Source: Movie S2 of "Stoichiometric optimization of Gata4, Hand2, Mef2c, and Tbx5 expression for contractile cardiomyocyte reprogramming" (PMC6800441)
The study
The authors use retroviruses to make mouse embryonic fibroblasts express the heart transcription factors Gata4 (G), Hand2 (H), Mef2c (M) and Tbx5 (T), aiming to turn them into cardiomyocyte-like cells. The order of the genes in a single vector changes the relative amount of each protein, and they compare several orders.

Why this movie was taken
It is one of six movies, one per vector or vector mix, used to look at calcium handling. Here the fibroblasts received the four-gene M-G-T-H vector, were kept in induction medium with TGF-β inhibitors, and were filmed live at day 18 after transduction. They come from αMHC-Cre: Rosa26-GCaMP3 mice, so the green calcium indicator GCaMP3 (brighter when calcium rises) is made only after the cardiac αMHC promoter has been active. Single green channel, epifluorescence microscope; 40 frames, one field. Frame interval and scale are not given.

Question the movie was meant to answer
Does calcium change over time in the GCaMP3-expressing cells, and if so in which cells and with what pattern?

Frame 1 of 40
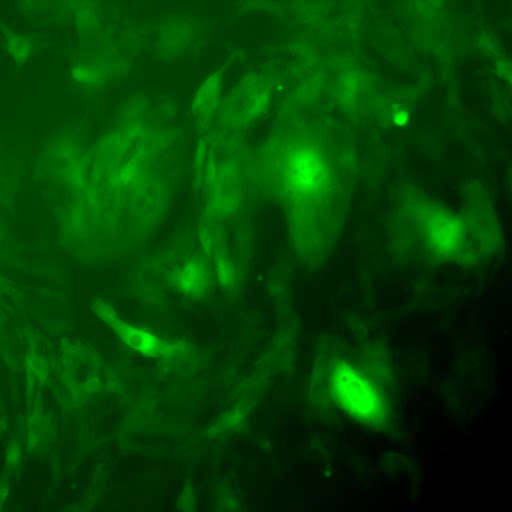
These are mouse fibroblasts that Gata4, Hand2, Mef2c and Tbx5 are pushing toward a cardiomyocyte fate, most likely a mixed population with cells at different stages of conversion. Once a cell has activated αMHC, Cre permanently unlocks GCaMP3 from Rosa26, so the indicator marks cells with a history of cardiac promoter activity, not proof of a working heart cell. In mature cardiomyocytes, depolarisation opens L-type channels, the entering calcium triggers release from the sarcoplasmic reticulum through ryanodine receptors, and SERCA and the sodium-calcium exchanger then clear it. Repeated rises and falls here would suggest that reprogrammed cells have assembled at least part of that cycle; steady signal would suggest a reporter without active calcium handling.

At this moment, GCaMP3 signal is very uneven. A few cells are intense, including a compact oval cell, a broad cell with a bright centre, and a slender spindle whose nucleus appears as a darker oval, as expected for a mainly cytosolic indicator. Many neighbours are faint, spread or elongated, and some of that haze could be autofluorescence or out-of-focus light. Brightness in one frame mixes GCaMP3 amount, cell thickness and calcium, so the brightest cells may simply be thick or high expressers. Only change over time within a cell can separate these.

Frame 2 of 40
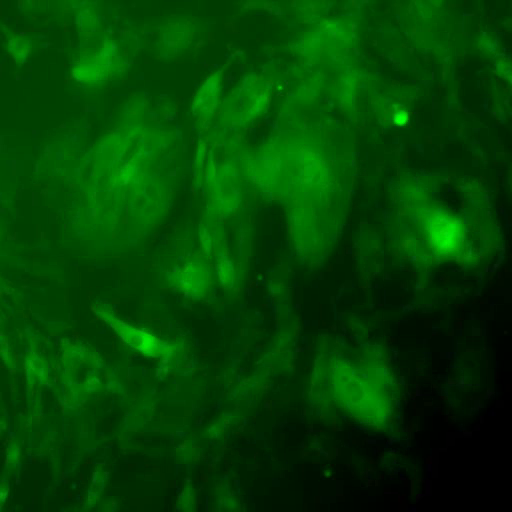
Calcium is falling in some reporter cells while it rises or stays high in others, so at least part of this population handles calcium actively, and not in unison. The oval cell loses most of its GCaMP3 signal in one frame step, and the bright centre of the broad cell fades too. Both keep their outlines, so this is probably calcium clearance after a rise, by SERCA and sodium-calcium exchange if those are in place. Bleaching or a focus shift would not dim these cells while the cell near the upper-left edge and a patch at the top of the field brighten and the rounded bright cell at the right stays high.

The earlier reading of the oval cell as compact needs correcting: its bright body now appears to sit within a broader, flatter cell or over a neighbour. The flank of the broad cell brightens as its centre fades, perhaps from calcium spreading or from an overlapping cell. The spindle changes little. One fall cannot yet show rhythm.

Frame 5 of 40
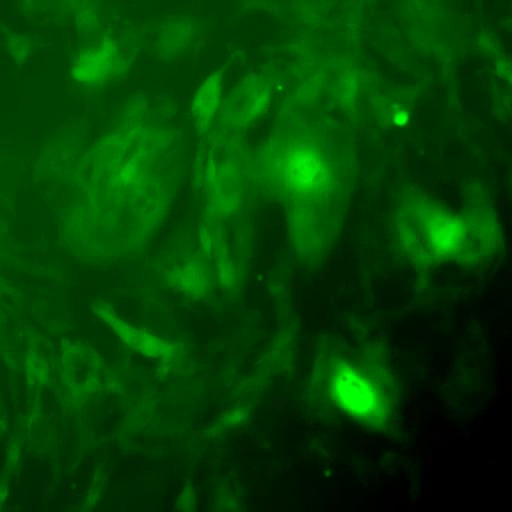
Calcium is now cycling in individual cells rather than just decaying: the oval cell stays low through frame 4, then jumps back to intense GCaMP3 signal by frame 5. A second rise in the same cell after a quiet spell points to repeated release or entry with clearance in between. Two peaks do not establish a regular beat, and slow sampling could miss others.

The broad cell's centre also recovers, but one frame earlier, so these two cells are not firing together. Its flank dims as the centre brightens, the reverse of before, which weakens simple outward spread and fits separate compartments or overlapping cells. Both bright centres contain small dark spots resembling nucleoli, so part of the signal may be nuclear.

The earlier view that the spindle changes little needs correcting: it brightens at frame 4, outlining its dark nucleus, then dims by frame 5. The rounded cell's body stays high while its surroundings change, possibly sustained calcium or simply abundant reporter.

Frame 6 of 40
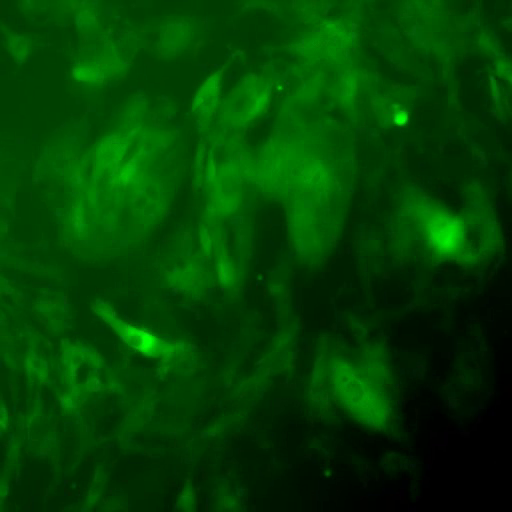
The oval cell completes a second calcium transient, dropping from its peak to a low level within one frame step, so whatever clears its calcium works quickly relative to the sampling. Its outline persists, and small dark nuclear details, probably nucleoli, remain visible, arguing against loss of the cell or of focus. The broad cell's centre falls at the same step, as at frame 2, so although their rises differed by a frame, their falls have now coincided twice. That could be chance or loose coupling.

Wider synchrony is absent: the spindle rises again, its cytoplasm bright around a nucleus that stays dark, while the upper-left cell loses much of its signal and the patch at the top gains. Fully coupled cardiomyocytes would normally fire together through gap junctions, so these cells probably follow largely independent pacing. The broad cell's flank again brightens as its centre fades, strengthening the case for separate compartments or overlapping cells. The rounded cell's body stays high while its left surroundings dim.

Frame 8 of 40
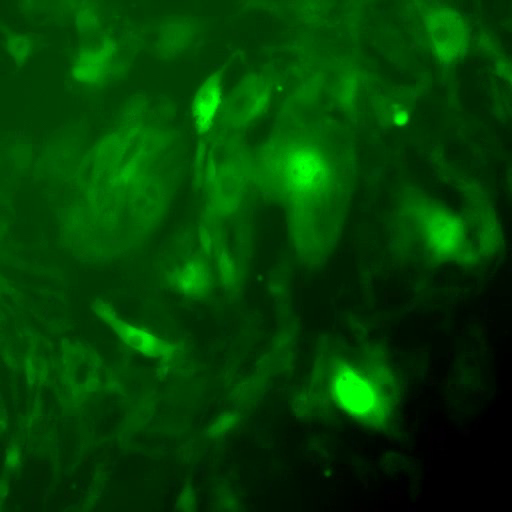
Several cells move from rest into a calcium rise almost together. The oval cell and the broad cell's centre both stay low through frame 7, then jump by frame 8, as does a tapered cell above them, while a cell with a dark nucleus near the upper-right edge becomes clearly visible. The oval cell has now peaked at frames 1, 5 and 8, so its release and clearance repeat, but its spacing looks uneven, and sparse sampling could be missing peaks.

The oval and broad cells now share a rise as well as two falls. That strengthens the case for loose coupling, though similar independent rhythms could do the same. The field is still not synchronous: the spindle stays high through frame 7 and then partly dims, and the large striated-looking area at left brightens in its upper part at frame 7 before fading. The cell below centre climbs over both steps, perhaps reflecting slower entry or release. The broad cell's flank dims at frame 7, while its centre still rests, and stays dim as the centre fires, so the two are not simply exchanging signal.

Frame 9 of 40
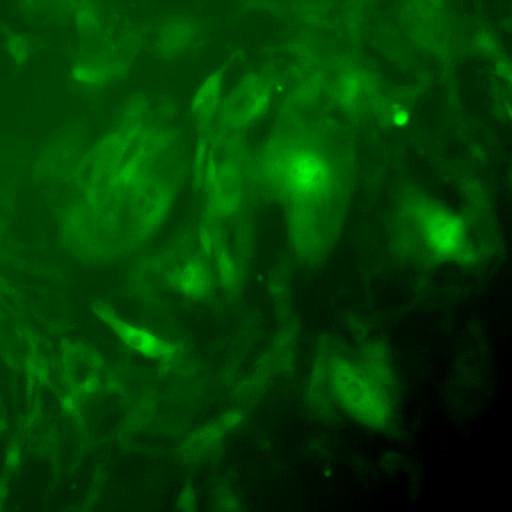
The cells that rose together are now clearing calcium on different schedules. The oval cell, the tapered cell and the upper-right cell all drop sharply within one frame step, while the broad cell's centre dims only slightly. This weakens the case for coupling between the oval and broad cells. Slower clearance in the broad cell could explain the difference, as could a new release between frames. Converting cells probably differ in how much SERCA and exchanger they have built, but the frames cannot show that.

Other cells begin their own rises: a flat cell near the lower edge becomes visible, and small bodies at lower left brighten. The spindle and the rounded cell's body stay high, though the area to the rounded cell's right dims.

With the oval cell dim, its nuclear outline shows, and one dark spot lies outside it. That spot is probably a cytoplasmic vacuole rather than the nucleolus suggested earlier, so it is not evidence for nuclear signal in this cell.

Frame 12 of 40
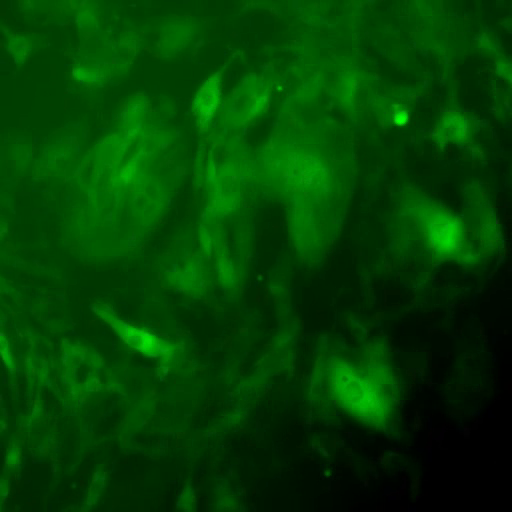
The oval cell shows only a partial calcium signal at frame 12 after staying low through frame 11: its rise above rest is about a quarter of its earlier peaks, so the frame probably caught the start or tail of a transient that peaked between frames. Counting it, signals fall at frames 1, 5, 8 and 12, so the spacing is closer to regular than I suggested, although sampling this sparse could disguise a faster rhythm.

The tapered cell brightens with it, as at frame 8, but also weakly. The upper-right cell does not join: it rises faintly at frame 11 and rests at frame 12. A separate cell below it lights instead, as a small patch at frame 11 and then a ring around its own dark nucleus. So the group that rose together at frame 8 does not reassemble, which weakens the case for coupling.

The broad cell does not follow strongly either: its centre clears at frame 10 and regains little. Durations differ too. A compact body at upper left flashes intensely at frame 10 and is dim by frame 11, whereas the cell below centre stays high through frame 10 before fading, probably reflecting prolonged release or slower clearance. The rounded cell's body remains high.

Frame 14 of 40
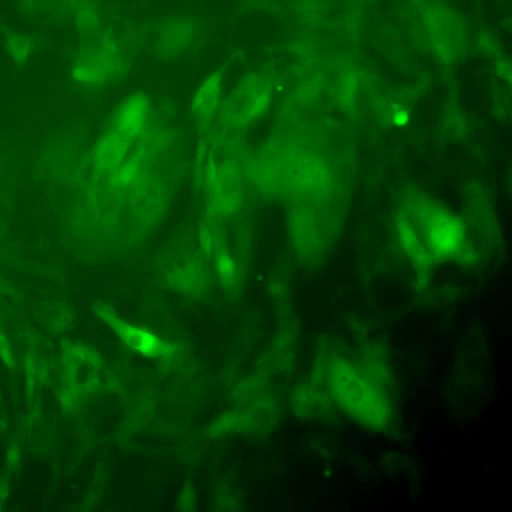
The oval and broad cells look increasingly like separate pacemakers of similar rate. The oval cell clears its calcium by frame 13 and stays low, while the broad cell's centre peaks only at frame 13, well below its earlier maxima, and falls by frame 14. The broad cell therefore led by a frame around frames 4 to 5, rose together with the oval cell at frame 8 and now lags, a drift that tight gap-junction coupling should prevent. This revises my last note: the broad cell did fire, one frame late. Its flank again brightens as its centre falls.

Cells that rose together at frame 12 also recover differently: the tapered cell dims by frame 13, but the ring-shaped cell holds its signal until then. Above it, the upper-right cell fires weakly at frame 14, three frames after its faint rise at frame 11.

A slender cell near the centre flashes for one frame, and its lower neighbour brightens next. Local spread is possible, but one sequence cannot exclude chance. By frame 14, the striated area's upper part, a thin cell beside the rounded one, and flat cells left of the oval cell have brightened, so activity is widespread but staggered.

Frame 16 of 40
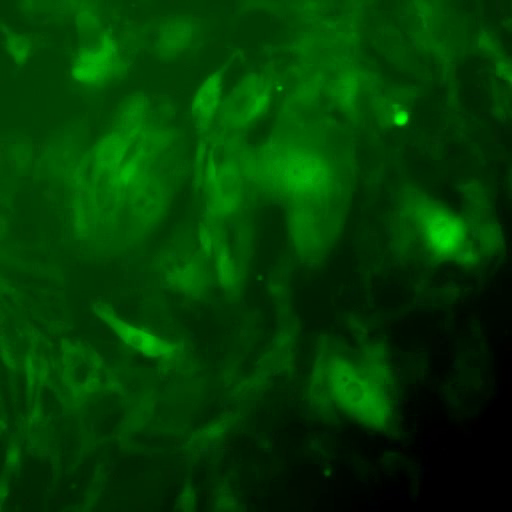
The broad cell is starting another calcium rise while the oval cell still rests. Its centre stays low through frame 15 and brightens by frame 16. After lagging the oval cell in the last cycle, it now leads again, so the order switches back and forth. That fits two irregular pacemakers better than the steady drift I described, and still argues against tight coupling. The oval cell's outline and nucleus remain clear, so its quiet spell is not loss of focus.

Most cells active at frame 14 clear within one step: the striated area's upper part, the thin cell beside the rounded one, and the flat cells left of the oval cell. The spindle fades more gradually, perhaps through slower clearance. A cell against the oval cell's right side flashes at frame 15 without recruiting it, so contact or overlap alone does not transmit the signal here. By frame 16 the patch at upper left has risen, while the rounded cell's body stays high.

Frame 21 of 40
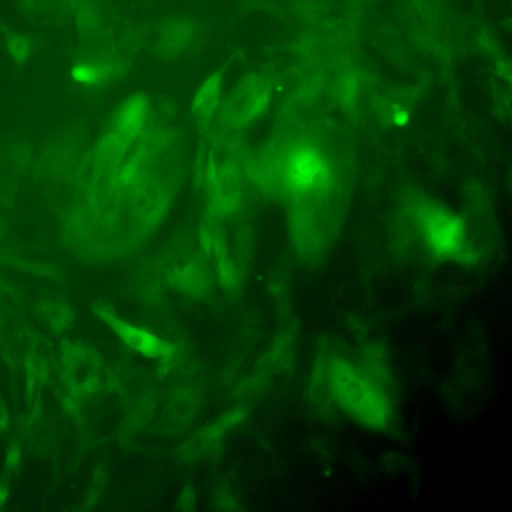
The oval cell makes no strong calcium rise in any frame from 13 to 21, but it does not fall silent: a faint whole-cell rise appears at frame 17, five frames after its partial signal at frame 12, and is gone by frame 18. Its pacing has probably slowed a little while its transients now peak between frames, leaving only their edges to be seen. A weaker release would look similar.

The broad cell's frame 16 rise was weaker than its usual peaks, held nearly level at frame 17 and cleared by frame 18. Its centre rests through frame 19, climbs at frame 20 and becomes intense at frame 21. A smaller release followed by a longer rest would fit variable store loading, but these frames may simply have missed the peak.

The upper-right cell fires weakly at frame 17 and more strongly at frame 20, continuing a three-frame spacing from frames 11 and 14. It fires at frame 20 without the oval cell, weakening their suggested coupling. At upper left, the broad patch brightens at frames 16 and 19, whereas its compact body flashes intensely at frame 21 with little patch signal, suggesting separate cells or compartments. A cell beside the rounded one flashes at frame 18 only, while the rounded body stays high.

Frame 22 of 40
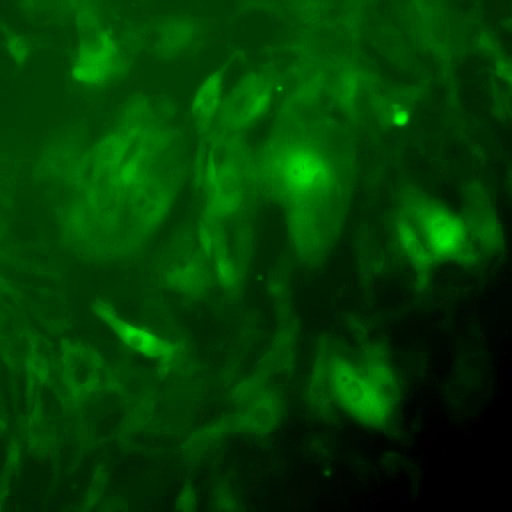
Neighbouring cells are trading places, some clearing calcium while cells touching them begin to rise. The cell against the oval cell's right side brightens again, as at frames 15 and 17, and shows its own dark nucleus, so it is a distinct, overlapping cell rather than part of the oval one. The oval cell also brightens slightly. Its neighbour was just as bright at frame 15 without lifting it, so this is probably the oval cell's own partial transient, five frames after that at frame 17, rather than borrowed light.

Below centre, an elongated cell fades as an adjoining flat cell appears around a dark nucleus. At upper left, the patch rises one frame after the compact body's flash. Spread between them is possible, but the patch brightened at frames 16 and 19 without that flash, so staggered independent firing fits too.

The broad cell's centre dims only slightly, as after frame 8, suggesting its calcium sometimes clears slowly or is renewed between frames. The striated area's upper part drops within this step, while slender cells beside the still-bright rounded body rise.

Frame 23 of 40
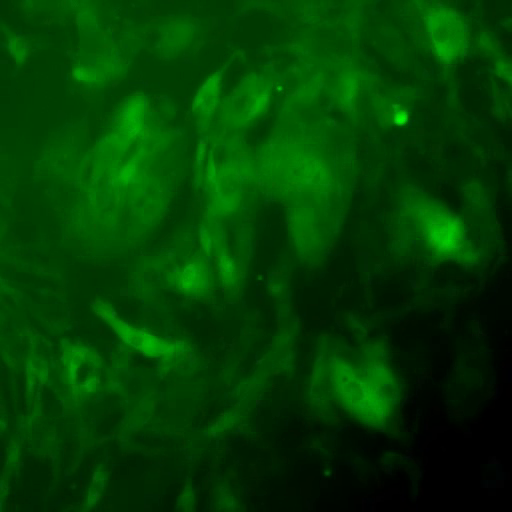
The broad cell finishes a prolonged calcium rise: its centre was intense at frame 21, only slightly weaker at frame 22, and is now low. This repeats the two-step fall of frames 8 to 10, so its calcium probably sometimes plateaus or is renewed before clearance finishes. A small bright body above the rounded cell is unchanged, so dimmer illumination is not the cause.

The upper-right cell rises again around its dark nucleus, three frames after its last rise, while the oval cell falls back to rest even though its right neighbour stays bright. The upper-right cell's steady three-frame rhythm, against four to five frames in the oval cell, makes their coupling unlikely. The striated area's upper part, high at 21 and low at 22, rises again as its lower part dims, which suggests distinct overlapping cells, at least one cycling close to the sampling limit. A ring-shaped cell at lower left and the cell below centre also brighten.

The rounded body now dims modestly as its slender neighbours clear, so my "steadily high" reading needs softening: its calcium may fluctuate, or overlapping cells contributed light.

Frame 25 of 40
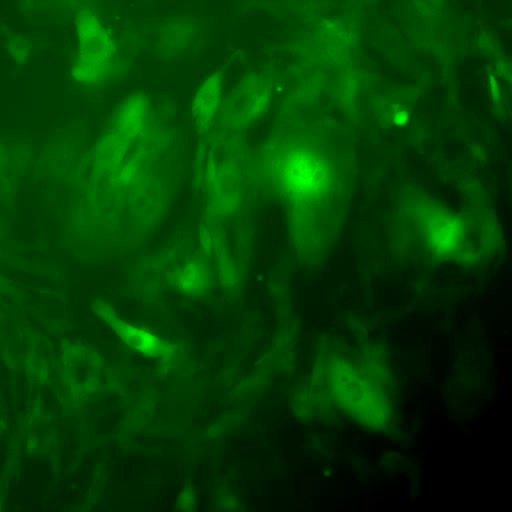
The broad cell fires again after a short rest: its centre is low through frame 24, then intense at frame 25, about four frames after its last rise. Its rises at frames 4, 8, 13, 16, 21 and 25 are three to five frames apart, so it has kept roughly steady pacing while the oval cell makes no full transient. Its left flank does not change as the centre rises, so the flank is not a mirror of the centre.

The striated area's upper part drops at frame 24 and returns at frame 25, alternating since frame 21; the cell below centre also dips and recovers. Alternation every frame sits at the sampling limit, so their true rhythm could be faster.

The upper-right cell clears by frame 24. The spindle's calcium builds around its dark nucleus at frame 24 and stays high. At upper left, the patch brightens around a nucleus of its own, confirming it as a cell and keeping its three-frame spacing from frames 16, 19 and 22. Beside the persistently bright rounded body, the signal to its right appears close by at frame 24 and along the outer edge at frame 25, so more than one cell probably lies there.

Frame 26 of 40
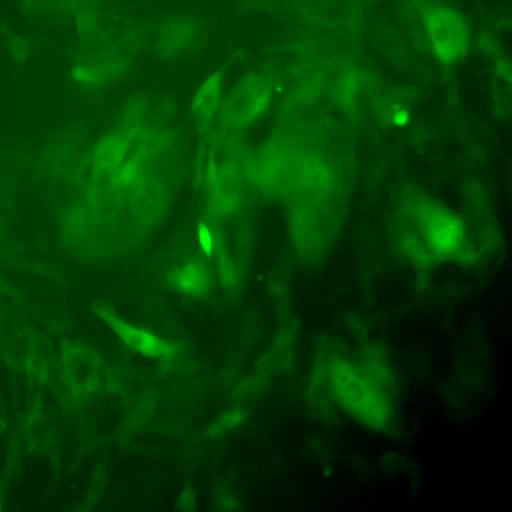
The broad cell clears its calcium quickly this time: its centre drops from intense to near rest in one step. The slower falls after frames 8 and 21 therefore probably reflect prolonged or repeated release, rather than the inherently weak clearance I considered at frame 9. Its left flank brightens again as the centre falls.

As the broad cell clears, the upper-right cell fires strongly around its dark nucleus. With its rises near frames 20 and 23, this gives three-frame spacing and suggests steady pacing of its own, although sampling may hide beats. The oval cell still makes no full transient.

A slender cell near the centre flashes intensely, while the striated area's upper part falls, extending its alternation since frame 21 as the lower left part brightens. At upper left, the patch clears around its nucleus, leaving a bright end. Around the persistently bright rounded body, the right neighbour fades as the left one rises, again consistent with staggered, separate cells.

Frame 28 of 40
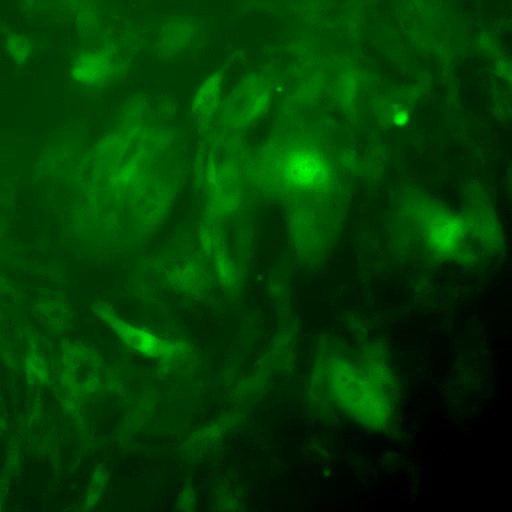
The broad cell refires at the short end of its range: its centre rests at frame 27, then becomes intense at frame 28, three frames after its last rise. Earlier gaps ran from three to five, so its pacing remains variable. Its left flank had already dimmed at frame 27, while the centre rested, and changes little as the centre fires, further evidence that the two follow separate timing. Small dark spots in the centre again suggest nucleoli and some nuclear signal.

The slender cell clears its intense flash by frame 27, leaving a faint cell body, while the cell below centre, just beneath it, stays high through that frame and fades only by frame 28. These cells probably differ in how long release lasts or how fast clearance works.

The upper-right cell clears within one step. The spindle dips at frame 27 and brightens again around its dark nucleus, so its high signal since frame 24 was not a continuous plateau. The striated area's upper part rebounds only weakly at frame 27 and is at rest by frame 28, so its alternation is fading, and the oval cell still makes no full transient.

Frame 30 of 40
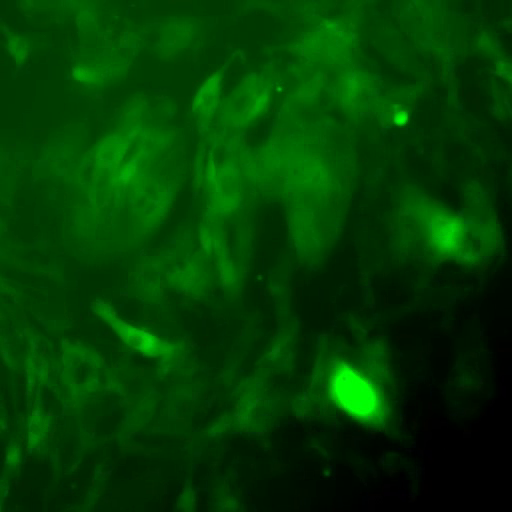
The oval cell fires strongly again: its calcium stays low through frame 29, then GCaMP3 jumps to intense signal within one step at frame 30. This is its first full-strength peak seen since frame 8, after only partial rises at frames 12, 17 and 22, so it never lost calcium handling. Its transients may have continued and peaked between frames, or releases may have been weak or skipped for a while, as a fluctuating trigger or incompletely filled stores would cause. The dark spot, probably a vacuole, persists in the same place, so the bright body is probably this cell rather than a neighbour lying over it. The display saturates, so neither nuclear signal nor a larger release after rest can be judged.

The broad cell's centre dims slightly at frame 29 and clears by frame 30, another prolonged rise, so the two cells again move in opposite directions. Elsewhere, the patch at the top rises, as it has about every five frames, the upper-left patch fades around its bright end, and the rounded cell's right neighbour reappears around a dark nucleus.

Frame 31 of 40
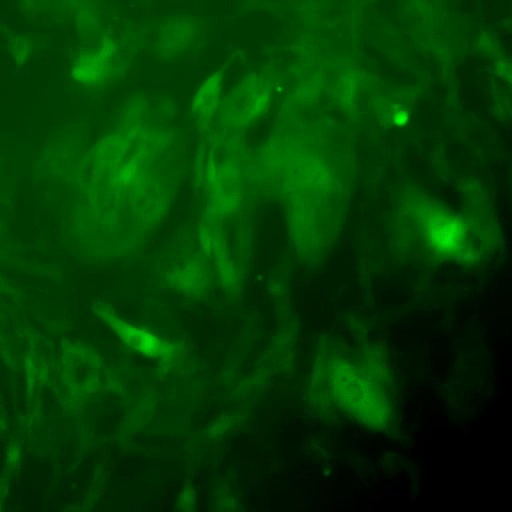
The oval cell clears its calcium within one step of its first full-strength peak since frame 8, so the intervening stretch of partial rises did not noticeably weaken its clearance. Its falls after frames 1, 5 and 8 were equally abrupt. Calcium removal, by SERCA or sodium-calcium exchange if those are in place, therefore still works, although the sampling is too coarse to compare true rates. As the signal falls, its nuclear outline reappears with the dark spot beside it, which supports a cytoplasmic vacuole and confirms that this same cell fired.

The broad cell's centre stays at rest, so the oval cell's transient did not recruit it within this step. Elsewhere activity remains staggered: the upper-left patch rises again from its bright end as the patch at the top clears, and flat cells left of the oval cell fade. The rounded cell's right neighbour dims while the rounded body stays high, again separating the two. The spindle also holds its signal.

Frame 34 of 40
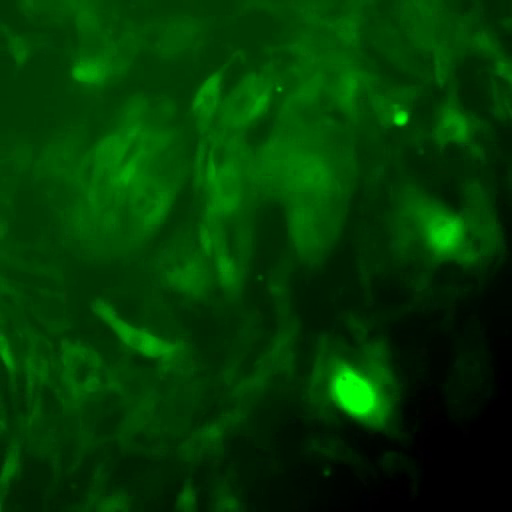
The oval cell fires again: its calcium stays low through frame 33, then GCaMP3 becomes intense at frame 34, four frames after its last peak. That matches its early three-to-four-frame spacing, so the stretch of weak signals before frame 30 was not lasting decline. It may have been a change in its trigger or stores, or only a shift in where the frames fell within each cycle. The brightest part sits around the nucleus while the cell's far end changes less, probably because the cell is thickest there, although nuclear signal or local release could contribute.

The broad cell now pauses. Its centre stays low through frame 34, making this longer than its earlier three-to-five-frame gaps. Its flank brightens at frame 32 without the centre falling, which further supports separate overlapping cells.

The tapered cell and a slender cell near the centre flash together at frame 32 and clear by frame 33; the slender cell last flashed six frames earlier. At frame 33 the upper-left compact body fires, and so does the ring-shaped cell below the upper-right one, its first rise since frame 12. The tapered cell leads the oval cell by two frames, weakening their suggested coupling. The spindle drops at frame 33 and stays lower.

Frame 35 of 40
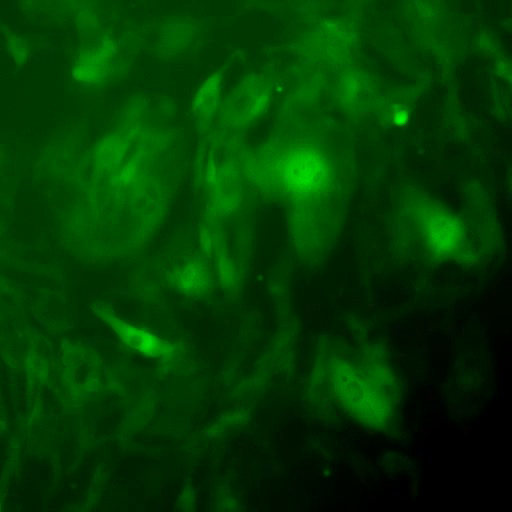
The broad cell ends its pause and fires: its centre, low through frame 34, becomes bright at frame 35, seven frames after its last rise at frame 28. No partial rise of the centre showed in between, so the cell may truly have skipped a beat. However, seven frames is about twice its usual spacing, so one short transient falling between frames would look the same. Its flank brightens along with the centre this time, the reverse of several earlier cycles, as two cells with separate rhythms would sometimes do.

The oval cell meanwhile clears its calcium within one step, exposing its nuclear outline and the separate dark spot again. Its clearance remains fast after this second strong transient. The overlapping cell on its right now stands out around its own dark nucleus.

The spindle recovers, brightening around a dark nucleus, while the upper-left patch, the patch at the top and the cell below centre also rise. The ring-shaped cell below the upper-right one clears. The rounded body dims modestly, further support for fluctuating rather than perfectly sustained calcium.

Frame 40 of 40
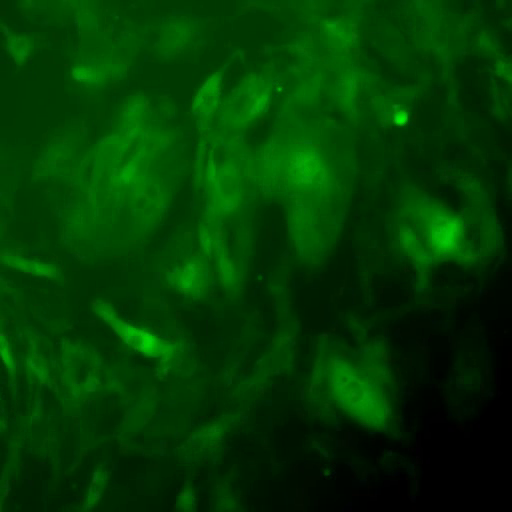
The population ends the movie still cycling calcium cell by cell, with no convergence toward a shared beat. The broad cell clears within one step by frame 36, and its centre makes a weaker rise at frame 40, five frames after its last. The oval cell makes no full transient after frame 34, passing its usual three-to-four-frame gap, though a brief peak between frames could be missed.

The slender cell near the centre flashes at frame 38 and the tapered cell at frame 39. They flashed together at frame 32, so their timing has slipped, which argues against tight coupling. The slender cell's flashes at frames 26, 32 and 38 are six frames apart, while the patch at the top rises at frames 30, 35 and 40 and the upper-left patch about every three. The cell below centre fires longer, staying high to frame 36, resting, then rising at frame 40, as thin cells at the left edge and the rounded cell's left neighbour light up.

Many αMHC-history cells therefore probably have working calcium release and clearance, and several keep a steady rhythm of their own, each at a different rate. What is missing is a common pace, not pacing itself. GCaMP3 alone does not show contraction or mature cardiomyocyte identity.

